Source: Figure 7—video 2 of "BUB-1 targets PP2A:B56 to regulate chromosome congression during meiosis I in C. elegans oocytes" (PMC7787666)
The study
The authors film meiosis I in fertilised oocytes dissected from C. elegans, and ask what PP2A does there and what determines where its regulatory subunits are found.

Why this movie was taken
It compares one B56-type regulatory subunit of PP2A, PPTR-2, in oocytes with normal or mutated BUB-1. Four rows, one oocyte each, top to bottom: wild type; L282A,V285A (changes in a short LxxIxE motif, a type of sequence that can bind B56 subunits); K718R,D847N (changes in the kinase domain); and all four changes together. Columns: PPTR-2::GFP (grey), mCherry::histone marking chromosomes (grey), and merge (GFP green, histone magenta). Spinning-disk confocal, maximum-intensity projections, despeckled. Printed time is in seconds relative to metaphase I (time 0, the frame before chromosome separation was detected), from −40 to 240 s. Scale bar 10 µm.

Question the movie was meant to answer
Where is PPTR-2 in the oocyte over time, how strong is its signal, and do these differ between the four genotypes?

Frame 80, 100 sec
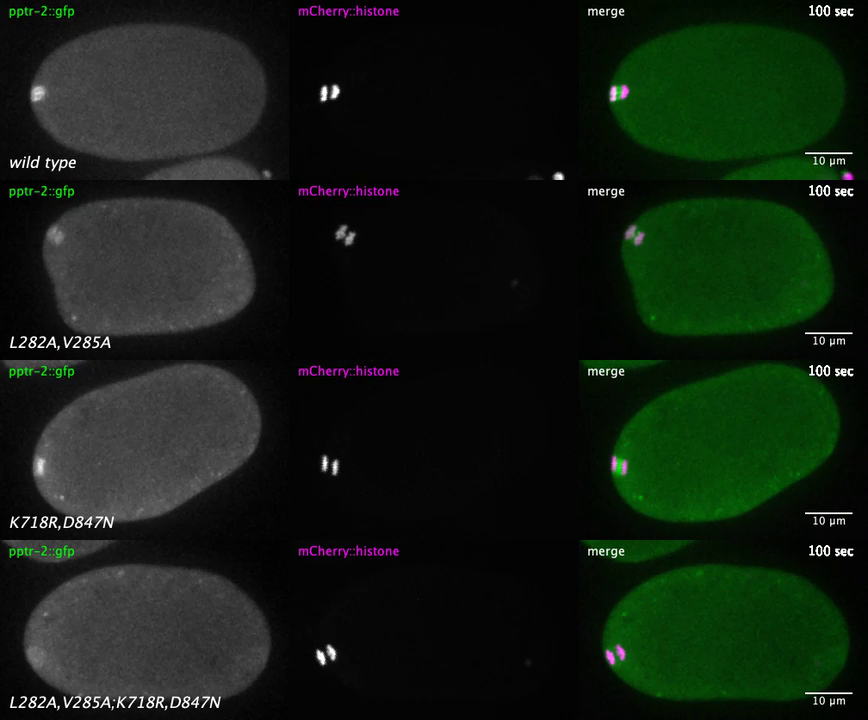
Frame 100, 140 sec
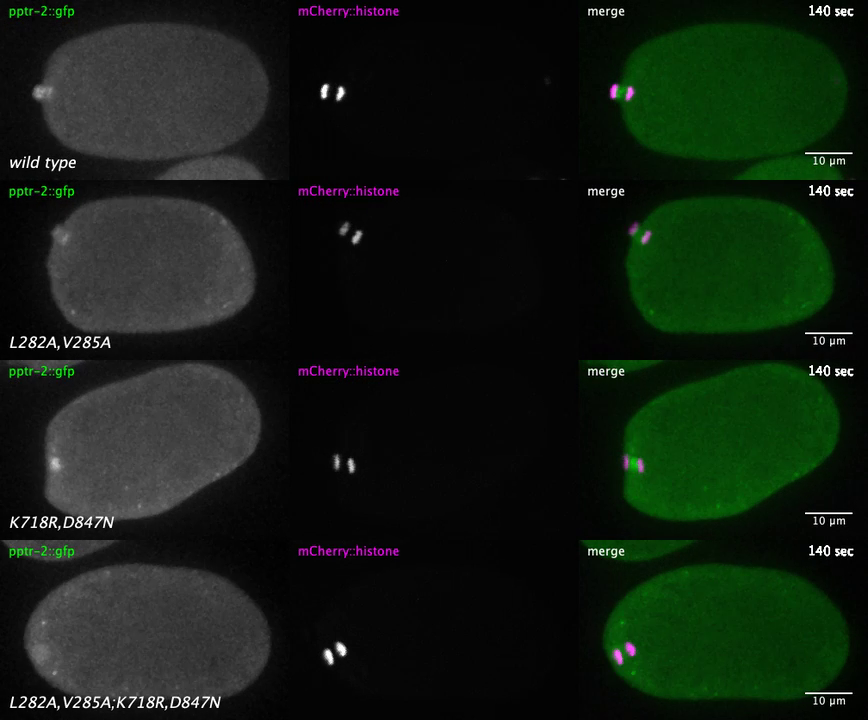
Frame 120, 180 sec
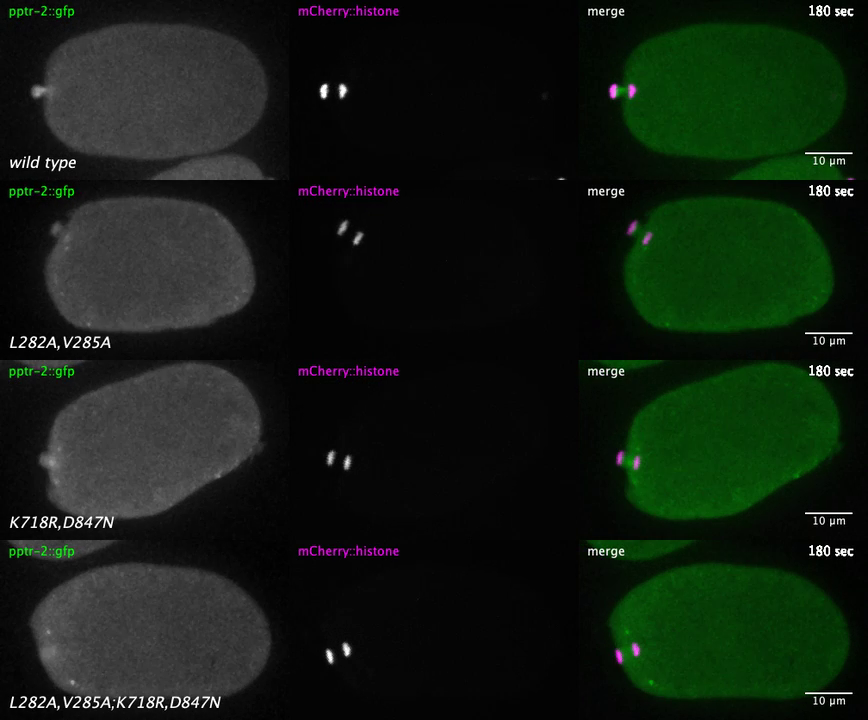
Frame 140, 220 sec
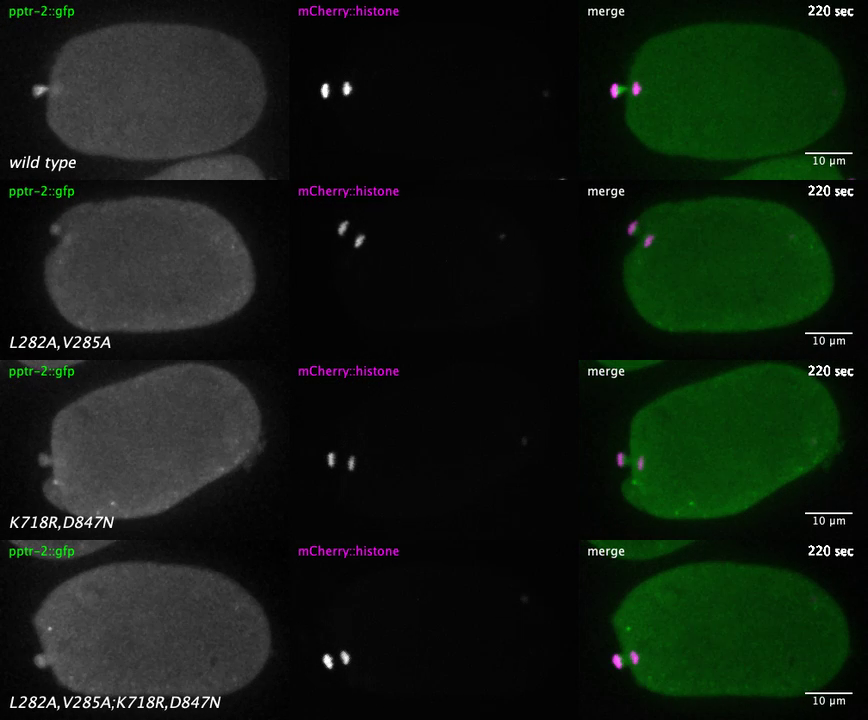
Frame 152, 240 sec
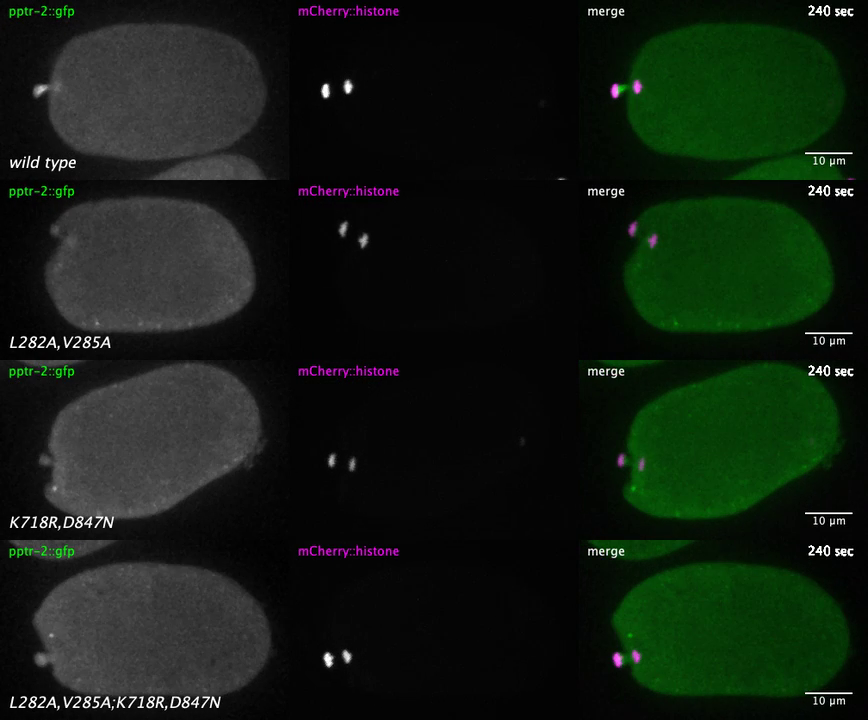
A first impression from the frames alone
Second, late PPTR-2 accumulation in the polar body neck after the anaphase pool has faded. Seen: wild-type PPTR-2 peaks near 80 s, fades by 140-180 s, then brightens again from 200 to 240 s as a wedge between the outer plate and the neck. None of the mutant oocytes builds a comparable wedge. Known: BUB-1 is reported to leave the spindle before this plate spacing. Inference: a different receptor, on the compacted central spindle or a midbody-like structure, may recruit PPTR-2 for abscission, or the shrinking neck may concentrate the remnant of the first pool. The absence in mutants could reflect bud timing or tilt.

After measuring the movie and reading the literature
Squeezing may explain late brightening in polar body
In one normal worm egg the phosphatase subunit PPTR-2 looks brighter again, as a wedge, behind the chromosomes being thrown out, but its total signal there changes little while the stalk narrows, so squeezing of leftover protein may account for most of it; this was not tested directly.

The deciding tests could not be run: no photobleaching, soluble GFP, neck marker or z-stacks exist for this film. What follows concerns one wild-type oocyte, checked against three other testable ones.

During anaphase of meiosis I PPTR-2 fills the gap between the separating chromosomes and fades as the outer set enters the polar body. The first reader saw it return at 200-240 s as a wedge and proposed a second recruitment.

The wedge is real in this oocyte. Peak signal falls from 4.36 times cytoplasm at 80 s to 2.55 at 160 s and climbs to 3.43 at 240 s, with no saturation and steady cytoplasm. Green tapers from the outer plate to the neck.

Whether more PPTR-2 arrives is less clear. At fixed distances from the plate the total is constant within about 4% between 180 and 240 s, while bright area falls from 98 to 69 pixels and the neck side narrows from 9 to 6. That fits squeezing. Regions that follow the lengthening bud gain 23-34%. A modest gain is not excluded.

Of three other testable wild types, one rebounds clearly, one weakly and one not by 220 s; none builds a persistent, brightening wedge. The clear one also has a neck of 6-7 pixels. Its whole-bud total is flat (346 to 354), but its fixed box rises 256 to 314, which counts against pure squeezing. Its inner chromosomes brighten too, so reloading for meiosis II is a serious rival.

None of three mutants, one oocyte each, shows a wedge, but their necks are 10-15 pixels wide at 240 s against 6. This cannot separate missing recruitment from missing constriction.

The paper prints this oocyte at 240 s without comment. Another wild type at 240 s has a tapering residual that is not visibly brighter than at 180 s, and a third a round bud at 260 s. No pooled PPTR-2 curve rises again. The nearest paper opened is the source itself; earlier work shows BUB-1 leaving in late anaphase and the ring becoming a midbody tube.

Conclusion: a true rise in peak brightness in one oocyte. Compaction of leftover protein is the best explanation, at about 50%; meiosis II reloading is next at about 25%, new recruitment about 15%. The cause is inferred, not shown.

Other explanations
1. Reloading around both chromosome sets on entry to meiosis II (about 25%). For: in the Fig. 3 oocyte the inner-plate excess rises 258 to 417 together with the bud; in the main film the inner excess rises 61 to 81 from 200 to 240 s. Against: in the main film it is small and the bud peak moves away from the plate, toward the neck.
2. New recruitment to a midbody-like or compacted spindle receptor (about 15%). For: neck-following totals rise 23-34%; peak moves toward the neck. Against: fixed-distance sums flat; no persistent brightening wedge in 3 testable wild types; published means do not rise again. No marker was available.
3. Change of tilt or of thickness along z seen through maximum projection (about 8%). For: the bud turns between 220 and 240 s, and maximum projections do not conserve total signal. Not testable here.
4. Saturation, bleaching or display scaling (about 2%). Against: no saturation, flat cytoplasm, smooth rise.
The reader's mutant contrast (0 of 3) cannot be read as failed recruitment, because necks are wider and n is 1 each. K718R,D847N had substantial signal at 140-160 s but lost it from the outer half by 220 s, which neither supports nor excludes BUB-1 dependence.

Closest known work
PMC7787666, the source paper (opened), is nearest: same protein, stage and oocyte; reports slow loss of PPTR-2 and prints the wedge. Left as new: only the measurement that peak brightness rises again in this oocyte while fixed-distance totals stay flat.
PMC6679583 (opened): BUB-1 leaves the spindle in late anaphase and AIR-2 stays in the central spindle; no PP2A.
PMC7571700 (opened): the polar body ring constricts between the chromosomes and anillin turns it into a midbody tube; gives the squeezing geometry, no PP2A.
PMC4365978 (abstract only): constriction compacts midzone microtubules into the midbody; general.
PMC5586252 (abstract only): PP2A-B' substrate recognition and cytokinesis; a lead only.

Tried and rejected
Whole-region threshold sums mix in the inner plate. The first neck-finding mask jumped to the plate edge in some frames, so mutant sums from it are not used; it was repeated with a neck limit and fixed cuts. My first draft called the bud total constant in the Fig. 3 oocyte from that mask alone; fixed-box, fixed-cut and excess measures there rise, so I lowered compaction from 70% to 50%. Fig. 2 video 3 whole-bud sums after 360 s (596 to 781) are not used, because the bud touches a neighbouring lobe. Fig. 6 video 2 bud sums rise (402 to 472 from 200 to 220 s) without a peak rebound; there the box is wide and the neck open, so oocyte cytoplasm may enter. No tubulin or CLS-2 movie was opened (limit of five).

